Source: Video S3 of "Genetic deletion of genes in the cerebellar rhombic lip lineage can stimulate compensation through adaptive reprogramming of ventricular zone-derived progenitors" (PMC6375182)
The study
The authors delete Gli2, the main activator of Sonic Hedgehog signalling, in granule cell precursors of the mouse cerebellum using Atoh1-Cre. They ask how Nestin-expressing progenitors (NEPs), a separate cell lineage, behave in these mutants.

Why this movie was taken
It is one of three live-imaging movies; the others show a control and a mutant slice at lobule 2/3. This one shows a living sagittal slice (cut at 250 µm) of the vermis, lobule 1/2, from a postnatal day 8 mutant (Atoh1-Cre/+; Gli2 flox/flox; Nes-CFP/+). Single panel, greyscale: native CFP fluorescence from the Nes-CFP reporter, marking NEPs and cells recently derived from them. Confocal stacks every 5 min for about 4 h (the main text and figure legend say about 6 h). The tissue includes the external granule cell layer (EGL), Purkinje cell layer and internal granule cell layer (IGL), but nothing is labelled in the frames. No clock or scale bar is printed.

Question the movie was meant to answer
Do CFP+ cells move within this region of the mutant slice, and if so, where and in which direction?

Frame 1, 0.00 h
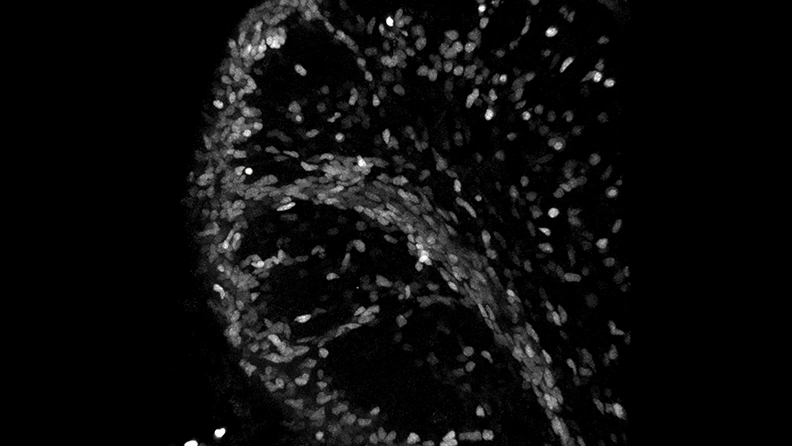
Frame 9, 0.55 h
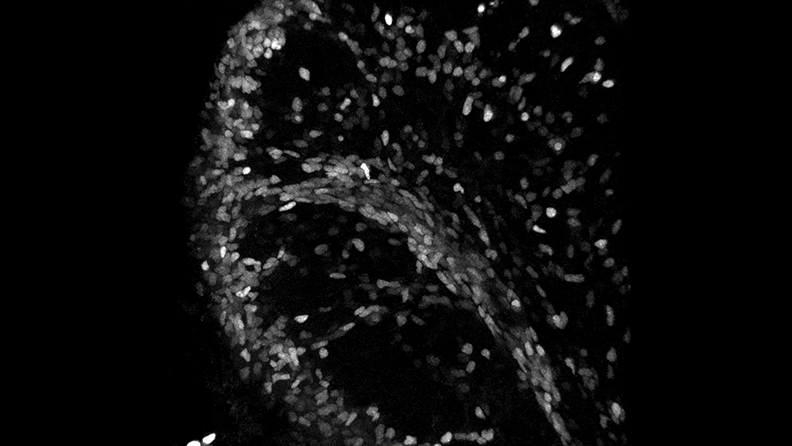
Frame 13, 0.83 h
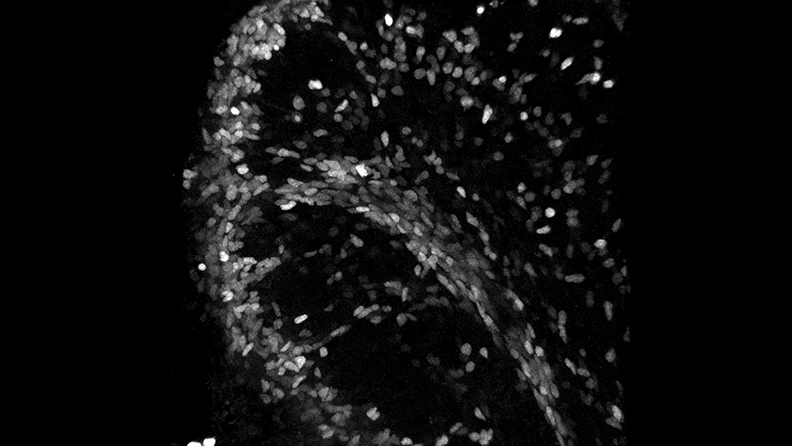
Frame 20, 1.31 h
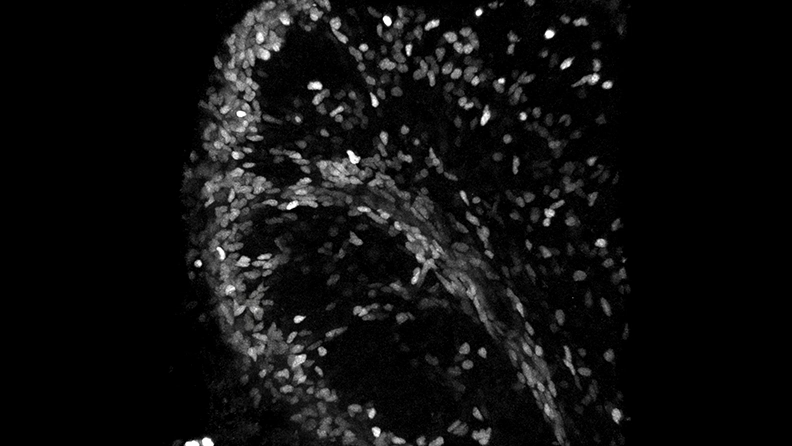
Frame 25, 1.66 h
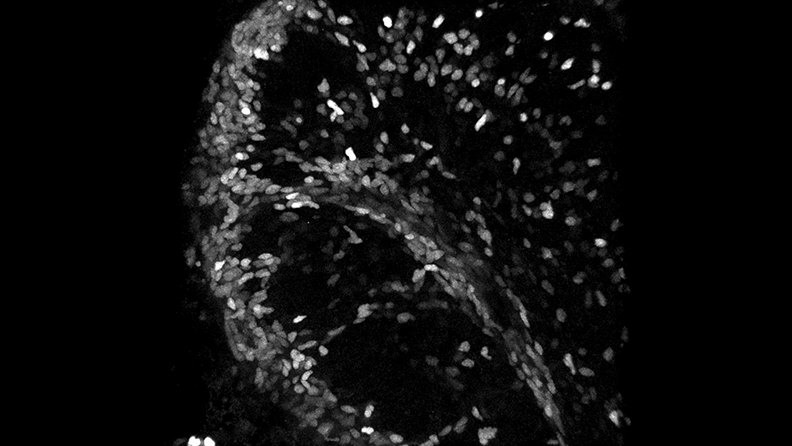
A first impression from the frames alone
CFP+ cells spread outward past the original outer edge of the margin. Seen: at the level of the junction, the outermost CFP+ cells lie roughly one to two cell lengths farther out by 3-4 h than at 0 h. A fringe of dim, loosely packed cells appears outside the original bright edge. A bright cell at the inner edge beside the junction stays almost fixed from about 1.2 to 3.9 h, so whole-slice sideways drift is not enough to explain it. The notes looked for cells arriving from deep tissue, but local spread outward from an existing margin population could also put NEP-lineage cells into a depleted EGL without any traffic in the stream. Inference: this could be local invasion of the EGL, flattening of the cut slice, or a deeper plane that includes more of the curved surface.

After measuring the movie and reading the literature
Outer rim creeps outward, tracked cells mostly don't
In one mutant mouse cerebellar slice the outer border of the labelled cell layer creeps out by about one cell width in four hours, yet of 70 cell tracks near that border 37 moved inward and only 6 outward, so cells spreading outward is not supported, while the true cause (change of imaged depth, bulging slice, or cells arriving from the side) could not be tested.

In this one mutant slice the outer border of the CFP+ margin creeps outward by 11-14 pixels over four hours in its middle part, at all nine thresholds tried. Deep tissue drifts 3.5-3.9 pixels the same way, leaving about one cell width. The first reader's observation is sound.

Its reading as outward spread is not supported. Of 70 tracks near the border, 37 moved inward, 6 outward and 27 neither. The sign survives stricter linking, but the strictest set of 17 bright tracks is weak. Of 57 tracks found beyond the old border, 2 were seen crossing it. That count is fragile: rejoining every broken track could make it 18, and among the brightest cells crossings and first-seen-outside are nearly equal.

The displacement test can see outward movement. In the other mutant movie, 12 of 30 tracks in one lobule move out against 2 in, and 11 of 20 against 1 in another limb, where the authors also draw outward arrows. In the control's left limb, 31 tracks show no net motion. Both movies show another lobule, so they check the method, not the genotype.

Why the border moves is untested. There is no surface label or z-stack. I favour, at about even odds, a slow change in imaged depth or slice shape that reveals different cells at a curved surface. Evidence against it must be stated: the border moves steadily from the start, whereas stream and IGL dim only in the second half, and no focus jump is found. The upper margin also really widens, and border and cells disagree, in the opposite sense, in one limb of the other mutant. In-plane bulging, entry of cells from neighbouring planes, and a minority of outward-moving cells all remain possible; a bright cell does move outward early on.

The paper weakens the invasion premise. Fig. 6g draws the EGL's upper edge along this same CFP+ border, so the margin is already EGL by the authors' reading, and Fig. 4 finds no significant thinning of the mutant EGL at this age. The paper reports stream cells moving from EGL to IGL, the direction most moving rim tracks share. Time-lapse of P7 rat slices shows the same inward direction. I found no mention of the border creeping.

So this is a real shift of an outline, probably geometric, in one slice, and of low interest. The original stacks with a pial label would decide it.

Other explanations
1. In-plane bulging or relaxation of the slice, about 18%. For: shift greatest mid-margin and least at the top; the band centroid shifts out. Against: cells should ride outward, and 6 of 70 do.
2. Cells entering the outer EGL from neighbouring planes by real migration, then moving in, about 15%. For: 50 tracks first seen outside, of which 24 then move in and 2 out. Against: does not by itself push the outline out; cannot be separated from focus change in one view.
3. Outward spread of margin cells (the first reader's idea), about 14%. For: some real outward movers, e.g. a bright round cell from (268,210) to (264,198) in about 1.4 h; up to 18 of 57 crossings if every broken track is rejoined; upper margin widening. Against: net direction inward, 37 v 6 of 70. The displacement test can detect outward motion: S2 lower-left 12 v 2 of 30, upper-left 11 v 1 of 20. The first-seen-outside count is weaker, since S2 lower-left gives 8 outside v 3 crossing despite outward motion.
4. Drift, gain or threshold alone, about 3%: drift explains 3.5-3.9 of 11-14 px; nine thresholds agree.

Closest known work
Nearest: PMC6375182 (source, opened): same slice; NEP-derived cells populate the EGL and move inward in streams. Same direction as most moving rim tracks; left unreported is only the outline creep and the inward bias at the rim, in one slice.
PMC12342822 (opened, passages): after irradiation Nestin progenitors migrate to the EGL, measured as CFP+ density in fixed tissue; no live border.
PMC9427104 (opened, passages): time-lapse of P7 rat slices, control cells move from EGL toward the IGL; same direction, different species and labelling.
PMC10805445 (opened, passages): Nestin-CFP slices after irradiation, end-point staining only.
PMC5766509 (search abstract only): tangential then inward radial granule cell migration in the EGL.

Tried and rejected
Gain and threshold effects (nine thresholds agree). Drift alone. Lower-left haze as a sign of depth change: it was the bright debris pair, so dropped. Dimming of stream and IGL as depth evidence: withdrawn, because it starts after half of the edge shift. "Cells brighten in place": withdrawn as proof, because lateral movement gives the same reading and 16 of 50 have a possible inside predecessor. First-seen-outside counts as a discriminating test: weak, see S2 and bright cells. Large focus jump: none found. Dense-flow reference values for IGL and stream disagreed with registration and were not used. Time reversal is symmetric by design and tests little. Dim tracks may swap identity.

